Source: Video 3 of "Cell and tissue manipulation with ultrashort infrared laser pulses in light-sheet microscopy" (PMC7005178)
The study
The authors built a multiview light-sheet microscope (MuVi-SPIM) combined with a femtosecond infrared laser, so that they can damage or activate chosen spots in living Drosophila and zebrafish embryos while imaging them in 3D.

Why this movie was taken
It tests the cutting of a single axon in the brain of a live transgenic zebrafish, 5 days post fertilization. The target axon lies about 65 µm deep, near the right optic tectum, and was exposed to the laser for 3 ms (604 mW average power). Cyan is Synaptophysin-sfGFP, expressed patchily in neurons so that single cell bodies and axons can be seen. Yellow is a pu.1-driven red fluorescent protein marking microglia, the resident macrophages of the brain. There is a single panel. The red arrowhead in the first frame points to an axon and presumably marks the laser target. The printed clock (min:s) runs from 00:00 to 30:00; whether zero is exactly the moment of the cut is not stated for this movie. The supplement gives a 20 µm scale bar, but none is visible in the first or last frame.

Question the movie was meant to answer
How do the targeted axon, the neighbouring neurons and the microglia behave over time after a local laser cut?

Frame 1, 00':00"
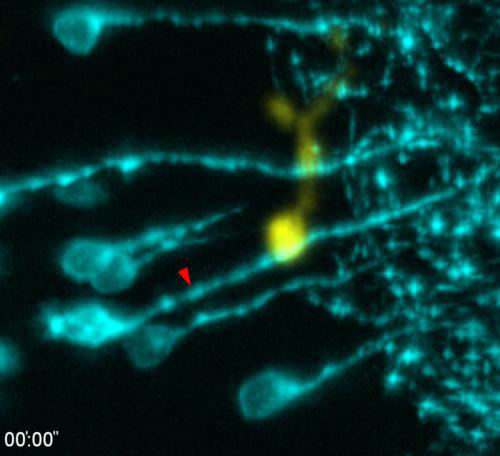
These are young neurons at the edge of the tectal region, each sending a neurite from its cell body into the synaptic neuropil. Synaptophysin is a synaptic-vesicle protein made in the cell body and carried outward by motors on microtubules. It therefore fills somata and marks neurites with beads, probably vesicle cargo or small swellings, while the dense puncta in the neuropil are probably mostly presynaptic sites. Because expression is patchy, many unlabelled cells must occupy the dark spaces.

The pu.1-labelled microglia is a resident macrophage. In other zebrafish and mouse work, such cells survey tissue with mobile processes and extend toward injury, guided partly by ATP released from damaged cells. The cut will test whether the axon separates, degenerates or reseals, whether its neighbours are spared, and whether this microglia responds.

For now, the marked axon looks intact: it runs unbroken from its bright soma past the arrowhead into the neuropil, without a gap or retraction bulb, so this is probably before the cut or before damage shows. The microglia has a rounded soma overlapping the axon farther along, and its main branched process points away from the target, across a neighbouring axon. It therefore shows no directed response yet, although overlap alone cannot prove contact.

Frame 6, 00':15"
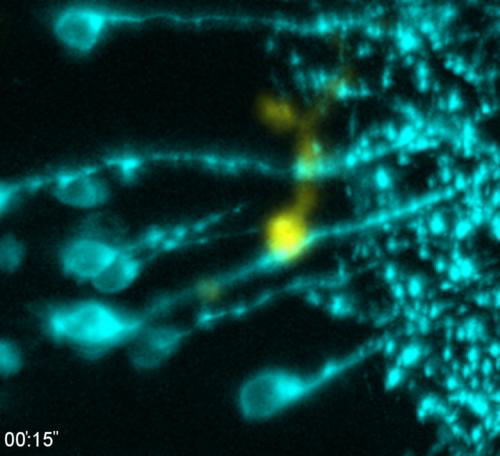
The targeted axon has probably just been hit: within 15 s the stretch between its soma and the microglia has turned faint and diffuse, and the bead near the arrowhead site is gone. Synaptophysin-sfGFP there was probably bleached, or dispersed as membrane and cytoskeleton were disrupted. A faint trace still spans the stretch, with no clear gap or retraction bulb, so severing is not proven. The distal axon remains continuous into the neuropil, as expected this early, since degeneration of severed axons usually takes hours.

A small spot in the microglial channel now sits on the axon close to the target. It has no visible link to the microglia, whose soma has not moved, so it is more likely laser-induced autofluorescence than an arriving process, though an out-of-plane process is possible.

Neighbouring axons stay traceable but look thinner or more beaded, while neuropil puncta brighten; a focus or display change could explain both, so I would not infer collateral injury or synaptic activity.

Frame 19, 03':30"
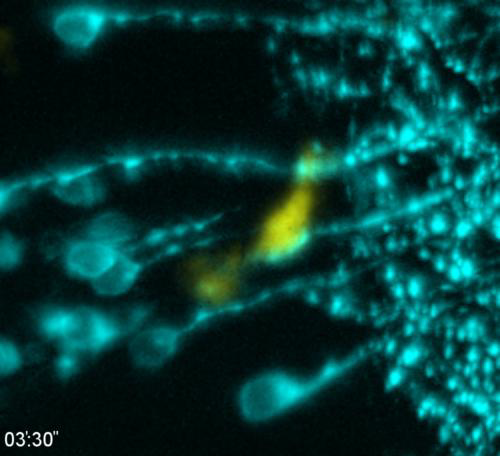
The axon now appears severed, and the microglia has turned toward the wound. By about 1 min the faint bridge from the soma has broken up, and the distal side ends in a bright, thick stump beside the microglia, probably through retraction and swelling, while its axon still runs into the neuropil. The injured soma dims, loses its tapered axon base and becomes lobed with a separate bleb, suggesting severe injury, perhaps from calcium entry, though not proving death.

The microglia bulges toward the lesion at about 1 min, extends a process along the stump, and reaches the target spot by 2.5–3 min. Its opposite branches then withdraw and its body elongates, suggesting that cytoskeleton and membrane are redirected toward the wound. ATP from damaged cells is a likely cue. The spot stayed put before the process arrived, supporting laser-made autofluorescence; engulfment is not yet shown. Most neighbouring axons persist, though one thin neurite's far end fades, perhaps from focus.

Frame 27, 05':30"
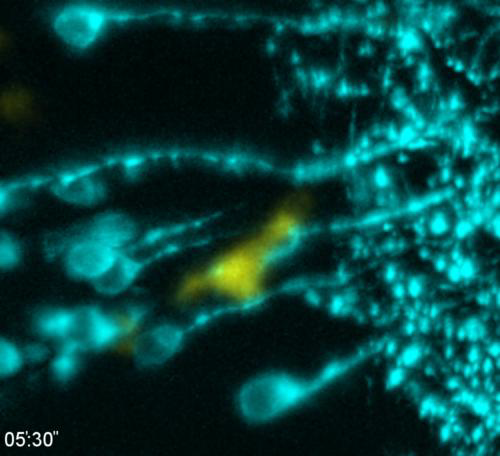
The microglia has moved from reaching toward the wound to relocating its body there. Between about 3:45 and 5:15 its leading process thickens and brightens while the old soma region thins into a tail, so cytoplasm, and probably the nucleus, flows forward along the process. Actomyosin contraction at the rear probably helps. The rear then lets go of the upper neighbouring axon, which is continuous where the microglia had covered it, so that crossing caused no visible break.

The distal stump stays along the microglia's flank, slimmer but not consumed, and its axon still reaches the neuropil. The bright spot at the target merges with the arriving body, so wrapping or uptake of debris is possible but unproven.

A new process now points past the lesion toward the injured soma. By 5:15 microglial signal also appears beside that lobed soma, perhaps an out-of-plane branch of this cell or another microglia. The soma stays lobed without regrowing an axon, and the axon below the microglia remains intact.

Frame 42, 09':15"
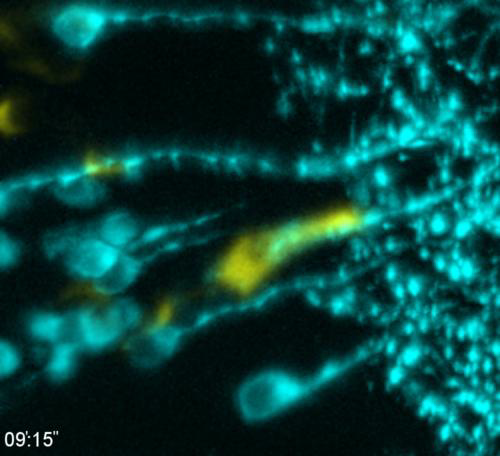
The microglia has shifted from reaching the lesion to ensheathing the severed axon. While its body stays at the wound, it sends a thick arm along the distal stump toward the neuropil, fastest between about 6:00 and 8:00, then slowing. Its branch toward the upper neighbouring axon withdraws as this arm grows, suggesting that actin and membrane are redirected, perhaps guided by adhesion or "eat-me" signals on the damaged membrane. Synaptophysin persists within the arm, so wrapping or early uptake is plausible, but digestion is not shown. Beyond the tip the axon remains traceable, though slightly patchier.

The process toward the injured soma thins until its end looks separate, either breaking off or linked out of plane. Microglial signal also shifts around that soma, whose lobes look rounder and more diffuse, consistent with swelling and continuing injury.

At 6:45 a bright, elongated microglial-channel profile crosses the upper axon in one frame only, absent 15 s earlier and later; a faint streak lay in the same place once, at 0:45. A crawling microglia could hardly come and go so fast, so a labelled myeloid cell passing through, perhaps in a vessel, or a momentary imaging artefact is likelier. The upper axon stays unbroken. Other microglial signal enters more slowly behind it, touching it by 9:15.

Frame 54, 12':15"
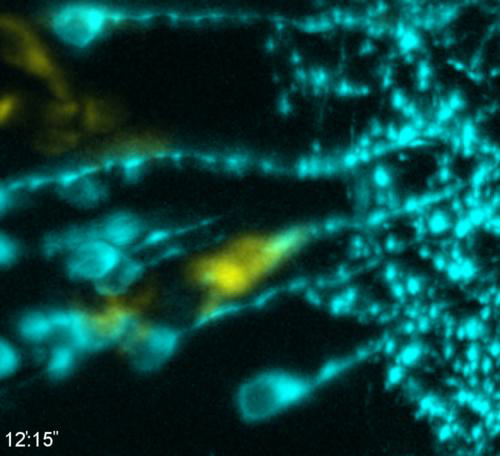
The microglia lets go of the distal axon and gathers back at the wound. Its arm edges farther along the stump until about 11:15, then shortens quickly by 12:15. The uncovered axon is thin and beaded but still continuous, so the arm had not consumed that stretch; the earlier ensheathment was reversible contact, probably a probing phase. The thick stump beside the body keeps its synaptophysin, and uptake there remains unproven.

As the arm withdraws, the cell body shortens and a bright zone forms at its wound-facing end, probably cytoplasm drawn back by actomyosin contraction. A short process then reaches the intact lower axon without visibly breaking it.

On the wound side, a link to the separated fragment reappears from 9:45 to 10:45, favouring an out-of-plane branch over breakage, then is lost by 11:15. The microglial signal at the lobed soma nevertheless strengthens, and by 12:15 it forms a star with radiating branches, so it is probably a separate microglia seen partly out of focus. Another, farther back, extends branches toward the upper axon, which stays unbroken; recruitment by the wound is possible, but routine surveillance would look similar.

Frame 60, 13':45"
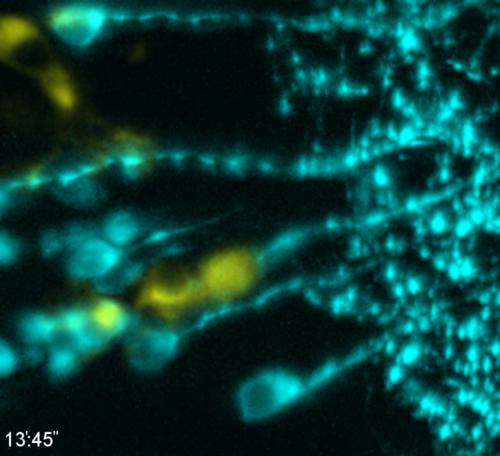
The microglia now turns from the distal axon toward the injured soma. By about 12:45 it has uncovered the thick stump, which keeps its synaptophysin and continues into the neuropil, so that stretch was embraced rather than eaten. Its body rounds up at the stump's end, while a faint wound-side extension spreads from about 13:00 and by 13:30–13:45 becomes a bright crescent around a dark space. This is probably an actin-driven cup or a large vacuole; a cup engulfing debris would show little synaptophysin if its contents were bleached or unlabelled, but processes curving around an unlabelled cell would look the same.

On the lobed soma, the star-shaped microglial profile condenses into a compact bright spot overlapping synaptophysin, with fine branches still around it. A dark gap separates it from the first microglia at 13:45, which supports a second cell, probably rounding up at the damaged soma, although a link out of plane cannot be excluded. Local uptake is plausible, but overlap in depth remains possible.

The process touching the lower axon withdraws, leaving it intact. The rear microglia's branches settle along the upper axon, also unbroken, consistent with surveillance.

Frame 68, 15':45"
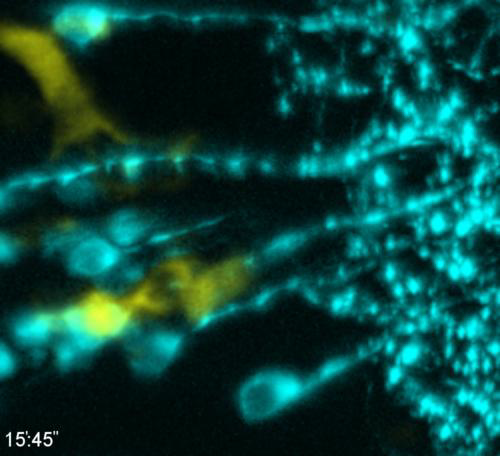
A second microglia is probably gathering at the injured soma while the first spreads to meet it. The compact spot there enlarges quickly between about 14:00 and 14:45 into a bright rounded mass. Its signal about doubles between 13:45 and 15:15, but the body at the stump loses less than half of that gain, so flow from the first cell alone cannot supply it; another cell moving in or rising into focus must contribute. Thin strands join the two from about 14:30 and become a thick bridge by 15:30, so they are now in contact or overlapping in depth. The authors' caption counts four microglia at the site by almost 15 min. The mass's overlap with synaptophysin fits engulfment of the damaged soma, but lobes persist beside it and clearance is not shown.

The crescent I read as a possible cup opens by 14:30, and the bridge later surrounds shifting dark gaps, so processes bending around unlabelled cells now seem likelier than a closed phagosome.

As the first microglia's body shifts away from the distal stump, the cut end tapers into a thin strand tipped by a spot, which may be tethered to the cell. The rear microglia pours its body into a thick trunk with a fan-shaped front at the upper axon, making recruitment more plausible. The upper and lower axons persist.

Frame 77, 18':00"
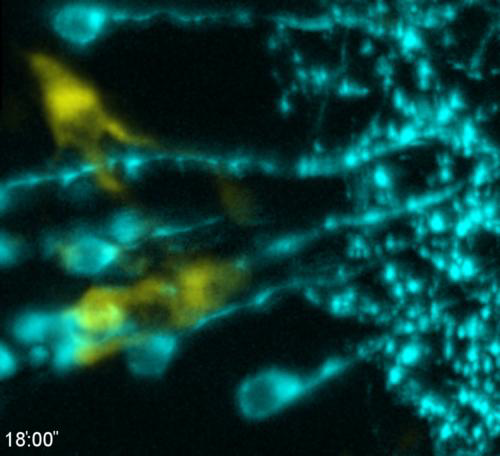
Microglia now appear to be wrapping the injured soma from several sides. The mass there broadens until about 16:30, then a second microglial lobe appears beneath it by 17:00. By 18:00 a rim of microglial signal encircles a rounded, synaptophysin-positive body, while a thin arm extends along the soma's underside. This is the best evidence so far for a phagocytic cup or phagosome, probably shaped by actin, though folds stacked in depth could look similar. Much synaptophysin remains outside the rim, beside a small round bleb, so uptake is at most partial. The first microglia still has a bright body nearer the stump, joined to this mass, so which cell forms the rim cannot be told.

The lower soma of the adjacent pair fades to less than half its synaptophysin signal while its companion holds steady, before microglial signal covers it. It may be injured or leaving the imaged depth.

The rear microglia releases its trailing end and carries its bright body forward. By 18:00 one process crosses the upper axon toward the injured cells, while another follows that axon toward a faint patch, perhaps its out-of-plane tip. Directed recruitment is now likelier. The upper and lower axons persist, and the stump's cut end is drawn out farther toward the wound.

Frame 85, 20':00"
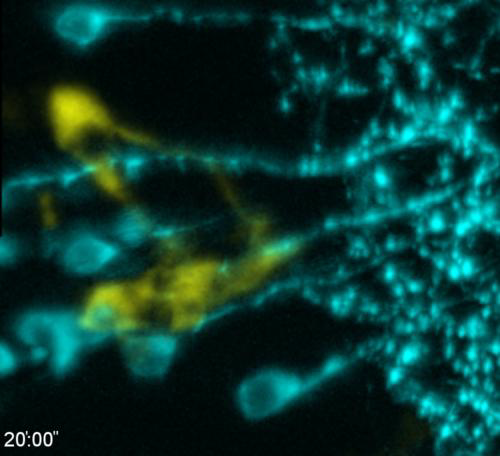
Microglia keep part of the injured soma in a cup, but it is not yet cut free. The rim thins around the synaptophysin-positive body and shifts slightly, while the arm beneath the soma withdraws by 19:15. The body does not dim; it looks brighter as the overlying microglial signal thins, and it stays continuous with the hook-shaped remainder of the soma. Nothing here suggests acidification, and pinching-off is not seen.

Microglial signal at the soma falls by about a third as it rises on the stump side, which fits cytoplasm moving toward the stump, although the touching cells cannot be told apart. From there an arm re-extends along the distal stump, quickly between 19:15 and 19:45. The spot at the stump's drawn-out tip has slid toward the wound and now lies at the microglia's edge, possibly gripped by it. The stump and its axon persist.

The rear microglia retracts its trailing tip and rounds up as its forward processes lengthen. The faint patch is now linked to its axon-following process, supporting my guess that it was the tip; this meets the stump region, strengthening the case for recruitment. Contact between the two microglia is unresolved, and the upper and lower axons remain unbroken.

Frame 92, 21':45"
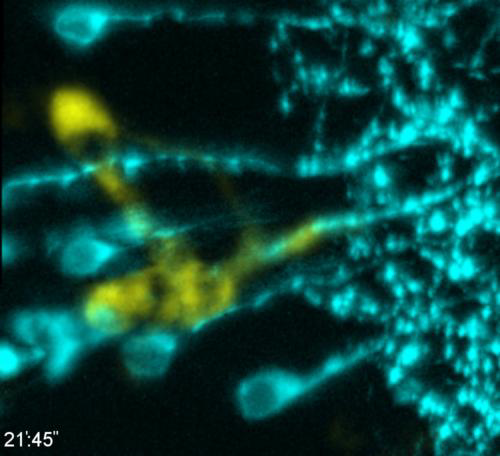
The first microglia is now probing farther along the severed axon, and the axon begins to slide back toward the wound. Between about 20:00 and 21:00 the arm lengthens toward the neuropil while the broad sheet behind withdraws, leaving a bright segment joined to the body by a thin neck; by 21:45 the tip has drawn back slightly. Cytoplasm probably flowed toward the tip, although the rear microglia's process meets this neck and could contribute. From about 20:30 synaptophysin beads on the distal axon move inward, against the arm's advance, by about a quarter to a third of a soma width, while the upper axon and neuropil stay put. The microglia may be pulling on membrane it grips, or the cut axon may be shortening; the axon stays continuous, so this is not yet consumption.

The main body rounds up around several dark spaces, with a bright rim at its neuropil end by 21:30. These may be vacuoles or phagosomes, but gaps between folds remain possible. The synaptophysin-positive body stays in its cup, joined to the lobed soma outside, so engulfment has not visibly advanced.

The rear microglia's axon-following process thins after 21:15 as its other process stays thick and reaches the injured region, suggesting it is concentrating on one route. Neighbouring axons persist.

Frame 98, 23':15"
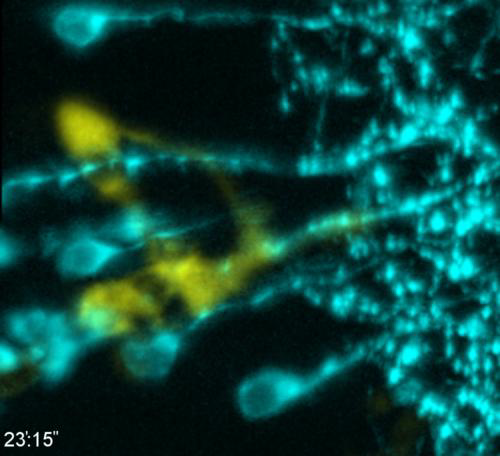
The first microglia extends its wrap farther along the severed axon while its body loosens at the wound. From about 22:15 the thin neck fills into a broad arm base, and after 22:45 a thin, dim tip advances toward the neuropil, probably as cytoplasm redistributes along the arm. The axon stays continuous beneath it, so consumption is still not evident.

The bright rim at the body's neuropil end disappears early, and a dark space enlarges toward the underside by 22:45. This favours gaps between folds over sealed phagosomes. The synaptophysin-positive body remains in its cup and the lobed soma outside, so uptake has not visibly advanced.

My guess that the rear microglia was concentrating on its thick process now looks wrong: that process shortens and dims, while the axon-following one brightens from 22:15 and stays linked to the arm base. The cell may be redistributing cytoplasm between routes, though fusion is not shown. Faint microglial signal also appears beside the lobed soma, possibly another cell or process. Neighbouring axons persist.

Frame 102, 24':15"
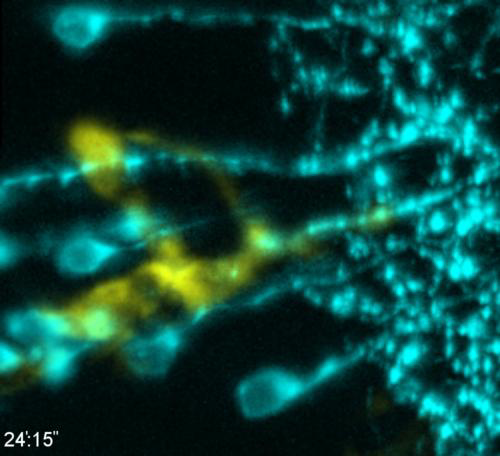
The rear microglia now begins moving its body toward the injury. Its bright body slides across the upper axon as the thick process ahead broadens, and by 24:15 a bright lobe stands where that process meets the first microglia. Actomyosin probably drives cytoplasm forward, as in the first cell's relocation. I dismissed this thick route too soon; the thin axon-following process persists too. The upper axon stays unbroken.

Microglial signal spreads farther over the injured soma, reaching between its lobes. From about 23:45 the synaptophysin-positive body within the wrap rounds up and its connection to the rest of the soma narrows and dims. This fits a microglial fold starting to constrict off a piece, though the injured soma could also be blebbing by itself. The piece keeps its brightness, so there is no sign of acid quenching, and uptake is still unproven.

Along the severed axon, the tip edges toward the neuropil until about 24:00, then remains as a small patch while the sleeve behind it thins and its base rounds up. The tip is either joined by a very thin strand or detached. The uncovered axon remains continuous and its inward slide has nearly paused near the wound, so this is again reversible contact.

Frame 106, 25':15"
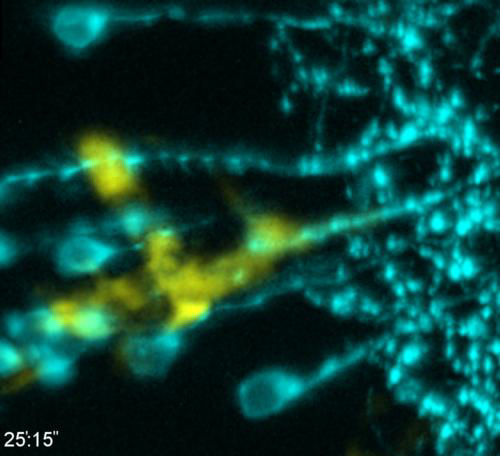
Microglia have nearly separated a piece of the injured soma. The synaptophysin-positive body inside the wrap rounds up, and by 25:15 a dark notch lies between it and the remaining lobes, with microglial signal on its far side and around it. A constricting phagocytic cup is the likely cause, although spontaneous blebbing could help. The piece stays bright, so digestion has not begun visibly.

The rear microglia keeps hauling its body toward the injury while its detour along the upper axon fades. Its bright body slides across that axon, which stays unbroken, and its axon-following process dims from about 24:30, leaving only a stub at the stump. The thick route also dims just ahead of the body, so the stalk below looks separate; it may still be joined out of plane, and which cell owns it is unclear. The bright lobe where the two cells met shifts toward the intact lower axon, touching it by 25:00 and forming a compact foot by 25:15. Cytoplasm probably streams into this new contact, without visible damage.

Along the severed axon, the distal patch fades by 24:45, then a thin sleeve re-extends from a thickening base. Beads on the still continuous axon resume sliding toward the wound, most clearly near the neuropil, so the wrap now looks more like gripping than mere probing.

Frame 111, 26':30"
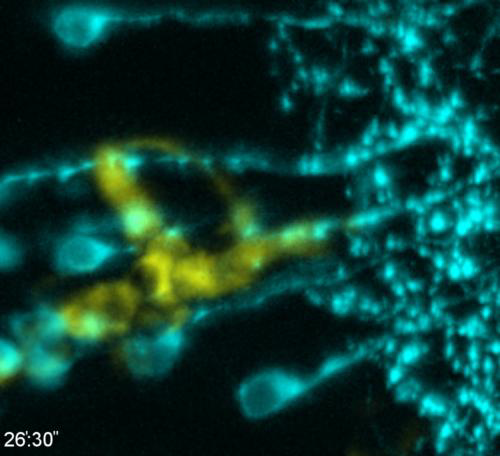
The microglia are now drawing the severed axon toward the wound. Its synaptophysin beads slide inward by roughly 0.4 of a soma width from 25:15 to 26:30, and the axon becomes segmented, while the upper axon and neuropil puncta barely move. The thin sleeve retreats after 25:45 and thickens over the same period, so the cell is probably pulling axon it grips, though contraction within the axon could contribute. The axon is still traceable to the neuropil.

At the injured soma, the piece in the wrap stands apart from the lobes from 25:30 to 26:30, its visible area falls by about half, and microglial signal surrounds it and a neighbouring dark space. This is the best case yet for engulfment of part of the soma; its late dimming could reflect acidification, but neighbouring lobes also dim, so a depth shift fits too.

The rear microglia reaches the injury by two routes. Its body stretches off the upper axon, covers a synaptophysin-positive patch and nearly meets the stalk by 26:15–26:30, so the stalk probably belongs to it. A thin arc re-forms over the upper axon to the stump, so the detour had only thinned or left focus. The compact foot shrinks after 25:45, leaving the lower axon intact, while a bright column forms in the stalk above. The upper axon stays unbroken.

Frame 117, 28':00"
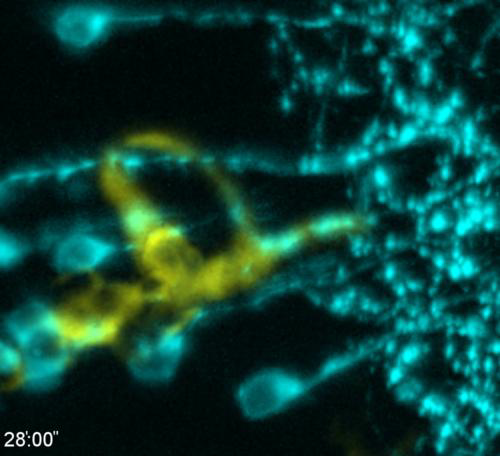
The severed axon now probably parts a second time as it is pulled in. From about 26:45 its signal thins at the neuropil edge, ahead of the sleeve's tip; the near portion keeps sliding toward the wound and its outer end draws back, while synaptophysin deeper in the neuropil stays put. Fragmentation in zebrafish lateral-line axons starts about three hours after a cut (PMC3780720), so microglial traction is a likelier cause, though loss from focus could exaggerate the gap. The sleeve lengthens over the moving segment from 27:00. Synaptophysin also appears along the arc to the stump, nearly doubling between 26:15 and 27:45 while microglial signal there changes little, so neuronal material is probably drawn along that process.

At the injured soma, the stalk's bright column fades by 27:00 as a compact bright mass forms beside the wrap, peaks at 27:15 and spreads along its underside, probably a contraction-driven pulse of cytoplasm. The separated piece of soma brightens again at 27:15, arguing against steady acid quenching, but stays smaller than at 25:15.

The rear microglia's body joins the stalk in a continuous trunk by 27:15. By 28:00 a bright rim curves around a dimmer rounded zone there, perhaps a vacuole, nucleus or fold. The upper and lower axons persist, though a thin microglial process touches the lower one.

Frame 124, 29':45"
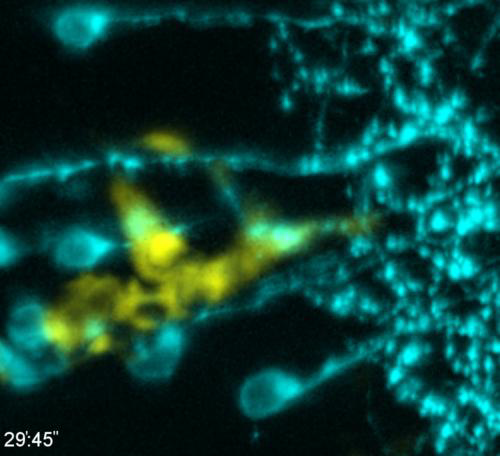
The microglia gather the torn axon into a clump at the wound. Between 28:15 and 29:00 the outer segment slides in and merges with the inner one, forming one thick synaptophysin mass inside the microglial outline as the sleeve thins. Only a faint strand still points toward the microglial tip patch, and the former course between that patch and the deeper neuropil no longer shows a clear axon. Because the bright segment moves bodily inward, hauling or recoil explains the change better than local fading; digestion is not shown. Synaptophysin also persists along the thinning arc.

At the injured soma, the bright underside splits into two foci. The separated piece has shrunk to a small remnant, about a fifth of its area at 25:15, beside one focus and within the wrap. This fits uptake and compaction of part of the soma, though sinking out of focus would also shrink it; the outer lobes persist. Nearby, processes loop around a dark space, perhaps an unlabelled cell.

The rear microglia's trunk slips off the upper axon by 29:30–29:45, leaving it unbroken, although an isolated cap of its arc remains beside it. The curved rim in the trunk condenses within about a minute into a compact bright mass, probably contraction-driven cytoplasm, so a fold is likelier than a vacuole. The lower axon remains traceable.

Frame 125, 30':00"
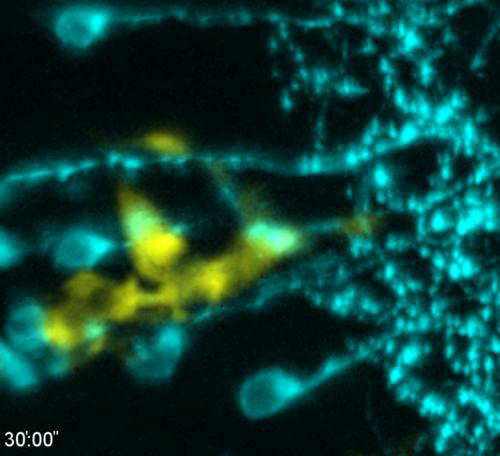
The microglia pulls back toward the wound with the gathered axon. In 15 s its sleeve edge retreats and the synaptophysin clump becomes shorter and rounder and shifts slightly inward with it, which fits hauling or recoil of axonal material. A thin synaptophysin-positive strand still links the clump to the microglial tip patch, but beyond that patch the former axon course stays empty up to the deeper neuropil, so the strand does not restore continuity. Another strand runs from the clump along the old arc toward the upper axon; its source is unresolved.

At the injured soma, the microglial focus beside the small separated remnant dims while the remnant and outer lobes persist, and the loop round the lower dark space opens, favouring mobile folds over a sealed phagosome there. The rear trunk draws farther from the upper axon.

So at 30 min the microglia remain gathered at the injury and clearance has begun but is unfinished: part of the soma has been separated and has shrunk, the outer soma shows no regrown axon, and much of the distal axon outside the neuropil has been drawn into a clump rather than left in place. The upper and lower axons survive repeated microglial contact, whereas the lower soma of the adjacent pair is no longer visible.

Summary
Tectal neurons send synaptophysin-carrying axons into the neuropil while microglia patrol between them. The target axon looks whole at 00:00; by 00:15 its laser-struck stretch fades, and by 03:30 it appears severed, its distal end swollen and its soma lobed. The nearest microglia extends a process that reaches the target spot by 2:30–3:00, then relocates its body there by 05:15. Damage-released ATP and actomyosin-driven flow are likely causes, but neither was measured.

That cell wraps the distal axon until 11:15 and releases it, still in place, by 12:15. Meanwhile a separate microglial profile, seen at the soma from 05:15 and star-shaped by 12:15, becomes a bright mass there by 15:45. A rear microglia hauls its body across the upper axon, which it releases by 29:45.

When the distal axon is wrapped again, from about 19:30, it slides toward the wound, slowly from 20:30 and fast after 25:15. It probably parts at the neuropil edge around 26:45 and is gathered into a clump by 29:00. Part of the injured soma separates inside the microglial wrap at about 25:15 and shrinks.

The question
Largely answered. The axon loses continuity near the target (00:00 versus 03:30), its soma becomes lobed without axon regrowth, and the distal axon stays in place for about 20 min before being drawn inward. Microglia reach the wound within minutes and accumulate: the authors' caption counts four by almost 15 min, of which three bodies can be followed here, merging beyond separation later. Partial engulfment of the soma is likely; digestion is not shown.

Neighbours fare unevenly. The upper axon survives microglial crossings, and the lower axon remains traceable. The lower soma of the adjacent pair fades, mostly between 15:15 and 18:00 and before microglial signal covers it, and the pair's neurites become fragmentary; spread of injury or a depth shift could explain this. Without an uncut control, wound specificity cannot be fully tested.

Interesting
First, the microglia first release the severed axon but later appear to reel it in. Beads move about half a soma width between 20:30 and 24:45, then about a whole one by 27:45, while the upper axon and neuropil hardly move. In zebrafish lateral-line axons fragmentation starts only about three hours after a cut (PMC3780720), so traction may explain this better than ordinary degeneration. Confidence is high for the inward movement, moderate for breakage at the neuropil edge, low for traction over axonal recoil. Test with a membrane-labelled axon in full 3D, with microglia ablated or their actomyosin inhibited.

Second, a rounded piece of the injured soma separates inside the microglial wrap and by 28:15 keeps about a fifth of its area at 25:15. In zebrafish spinal cord, engulfment of ablated neurons took 27 min on average (PMC4553390), a similar pace. Confidence is high for separation in this view, moderate for engulfment, low for digestion. Test with a pH-stable neuronal label and a phagosome marker.

Third, the soma becomes lobed within minutes although the target lay on its axon. Calcium entering through the cut may have injured it. Confidence is high for the shape change, low for calcium. Test with calcium and death reporters, varying the cut's distance from the soma.

